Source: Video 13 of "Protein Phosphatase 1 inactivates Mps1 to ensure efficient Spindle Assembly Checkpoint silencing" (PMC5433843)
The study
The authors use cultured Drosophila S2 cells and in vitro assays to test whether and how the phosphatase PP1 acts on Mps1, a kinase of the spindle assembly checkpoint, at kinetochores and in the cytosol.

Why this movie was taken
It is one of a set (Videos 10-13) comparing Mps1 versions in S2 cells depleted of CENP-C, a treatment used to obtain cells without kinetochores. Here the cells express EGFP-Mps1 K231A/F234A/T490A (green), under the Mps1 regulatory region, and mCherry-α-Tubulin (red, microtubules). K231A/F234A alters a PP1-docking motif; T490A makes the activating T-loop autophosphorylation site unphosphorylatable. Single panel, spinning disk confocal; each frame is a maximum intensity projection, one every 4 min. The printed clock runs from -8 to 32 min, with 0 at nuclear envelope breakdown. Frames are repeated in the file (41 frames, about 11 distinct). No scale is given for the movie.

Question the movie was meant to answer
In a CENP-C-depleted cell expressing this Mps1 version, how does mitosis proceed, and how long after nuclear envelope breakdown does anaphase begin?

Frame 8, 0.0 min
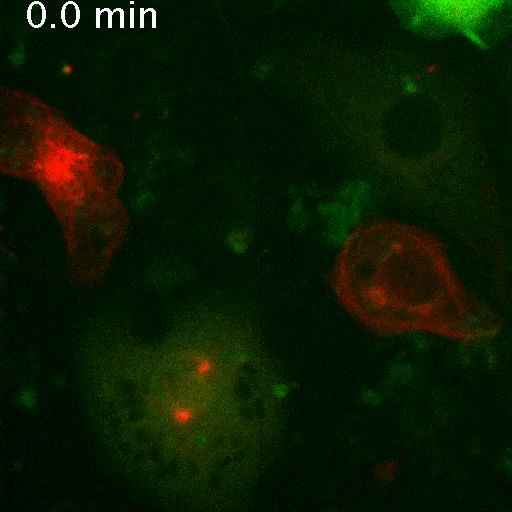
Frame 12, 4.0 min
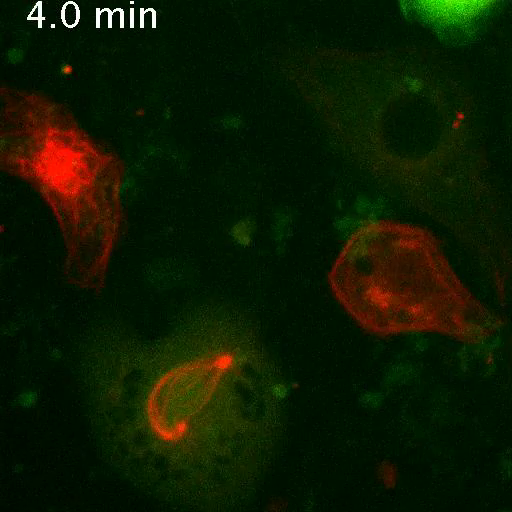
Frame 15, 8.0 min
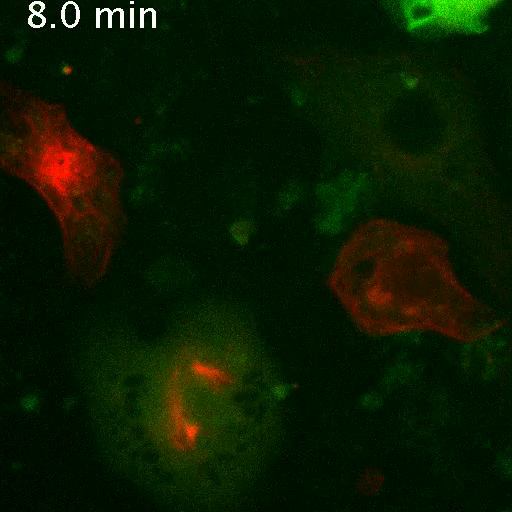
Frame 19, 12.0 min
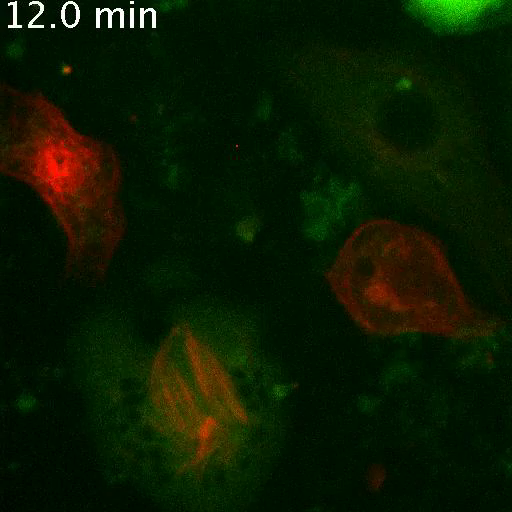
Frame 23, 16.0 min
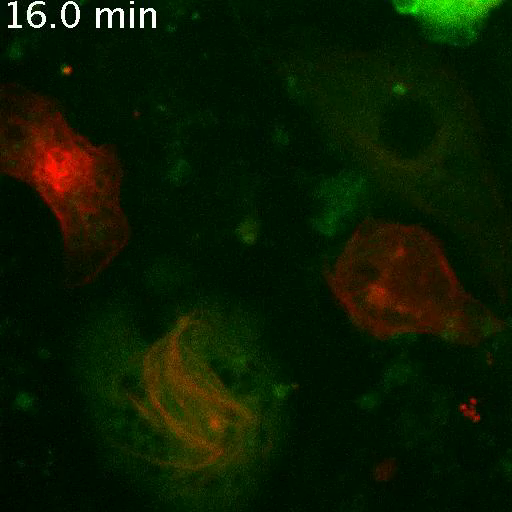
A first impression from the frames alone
The 8–12 min elongation may be largely a buckled spindle springing straight, not sliding-driven anaphase B. Frames: at 4 min the main tubulin bundle runs from one pole around a bow and a hook to the other. Traced by eye, its contour is about as long as the straight end-to-end array at 12 min, and both are roughly twice the prophase nucleus diameter. The 8 min C-shape has a slightly shorter contour. Inference: much of the apparent 1.5-fold elongation could come from stored curvature being released, with little new length. That weakens the movie's best cue for anaphase onset. The array bends again at 16 min, so some real growth or sliding probably follows. Poles that separate without elongation of the bundles would be an unusual route to an anaphase-like shape.

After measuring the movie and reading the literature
Bent spindle opens out; spring-straight idea unproven
In one kinetochore-depleted fly cell the early spindle is bowed and eight minutes later is a straighter fan of microtubule bundles, but flattened images four minutes apart cannot show whether stored bend was released, and fibres that were already straight speak against that being the whole story.

The cause of this shape change is untested: the needed 3D traces, faster frames and marked tubulin do not exist here, and the case is one cell.

What is seen: four minutes after nuclear envelope breakdown the CENP-C-depleted S2 cell has a lopsided spindle. A heavy bundle bows from the upper pole and hooks back to the lower one, about 153 px of contour for poles 79 px apart. It is a C at 8 min, a straighter fan of at least three bundles at 12 min and curved again at 16 min. Drift is only a few pixels. The first reader saw these shapes correctly.

The proposed meaning, a buckled spindle springing straight, is not established. At 4 min fainter fibres already follow the line between the poles, 77-82 px long and at intensity 75 or more where the surroundings are 34-54. They have no slack in projection for the 107-113 px span at 12 min. The 8-min contour is 92 or 147 px depending on which end of the upper rod is the pole. At 12 and 16 min no compact upper pole is detectable, though the same filter finds two poles at 0-8 and 20-24 min, so a pole-to-pole length cannot be defined.

Evidence against my own reading: no traced bundle at 12 min exceeds the 4-min bow, and the rise in tubulin-bright area varies from 1.16- to 1.73-fold with threshold. Neither proves net growth, and projection tilt remains open.

Among three sister movies, none shows a bent spindle springing straight, but only Video 12 (BubR1 co-depleted) has a comparable bowed spindle. It bends further from 8 to 12 min (contour 98 to 111 px, chord 87 to 79 px) and parts in the middle at 16 min. Videos 10 and 11 instead form extra apices without a bright pole.

The claimed consequence is also weak. Fig. 5C prints this same cell and labels anaphase onset at 16 min, after the 8-12 min change; which cue was used is not stated in passages read. Fig. 5-figure supplement 1 is only a western blot.

Bent spindles after loss of Drosophila kinetochore proteins are known (PMC1868777). Published S2 anaphase B speed (0.017 µm/s) is close to a rough 0.023 µm/s here, so ordinary growth or sliding could suffice.

Conclusion: real curvature in one cell; reorganisation of a multi-bundle array about 55%, straightening about 20%, projection about 20%. Low interest.

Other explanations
(1) Buckled spindle straightens with little new length (first reader), about 20% as the main cause. For: enough contour exists in the outer bow (153 against 115-119 px) and in one reading of the 8-min C (147 px). Against: straight inner fibres at 4 min; 92 px in the other 8-min reading; unidentifiable upper pole at 12 min; the one comparable cell (Video 12) bends more instead of straightening. Not excluded.

(2) Mainly projection: a spindle tilted in depth at 4-8 min looks short, then lies flat. About 20% as the main cause and a likely contributor. For: maximum projections; short bright rod and dim gap at 8 min. Against: nothing measurable; stacks cover the cell but z is not in the movie.

(3) The spindle has already split at 8 min, as in Video 12 at 16 min. About 5%. Against: the gap keeps about twice cytoplasmic intensity.

(4) Artefact: repeats, drift, scaling. Excluded for the shape change: distinct frames differ and drift is only a few px.

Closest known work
Nearest: PMC1868777 (opened at matching passages). RNAi of Drosophila kinetochore proteins lengthens spindles and in many cases they bend, presumably because poles reach the membrane. Same: kinetochore loss and bent spindles in Drosophila cells. Differs: spindle lengthening is reported with the exception of CENP-C; no live straightening in the passages read. Left as new: only that a bowed array in one CENP-C RNAi cell is a straighter fan 8 min later.

PMC3080273 (opened at passages): S2 anaphase B adds about 5 µm at 0.017 µm/s. Same cell line; kinetochores intact; no passage on buckling found.

PMC10775986 (opened at passages): C. elegans meiotic spindles lacking crosslinkers bend into a U or break in anaphase B; bent ones were measured with a segmented line. Differs: organism, and bending rather than straightening.

PMC6003134 (opened): no relevant passage on bent S2 spindles. Others seen only as search results.

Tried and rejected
Minimal-cost tracing at 12 min jumped between bundles; its 'left outer' and 'apex-bottom tail' values were dropped for hand splines. Tubulin excess (470k, 400k, 535k at 4, 8, 12 min) and bright area (threshold-dependent) were rejected as proof of growth. The green channel is a diffuse haze and does not locate poles; its cell mean is steady at 41.5-43.7. A second reference spot in the drift test was not a real speck and was ignored. Video 12 checked the hand tracing: contour 98 to 111 px while chord fell 87 to 79 px, a bend plain by eye. I dropped my earlier suggestion that pole convergence shows how exit looks in general: it is seen in the one cell each of Videos 10 (117 px at 24 min to 43 at 40 min), 12 (81 at 16 to 18 at 24 min) and 13 (64 at 20 to 34 at 32 min). Poles were not measured at exit in multipolar Video 11.

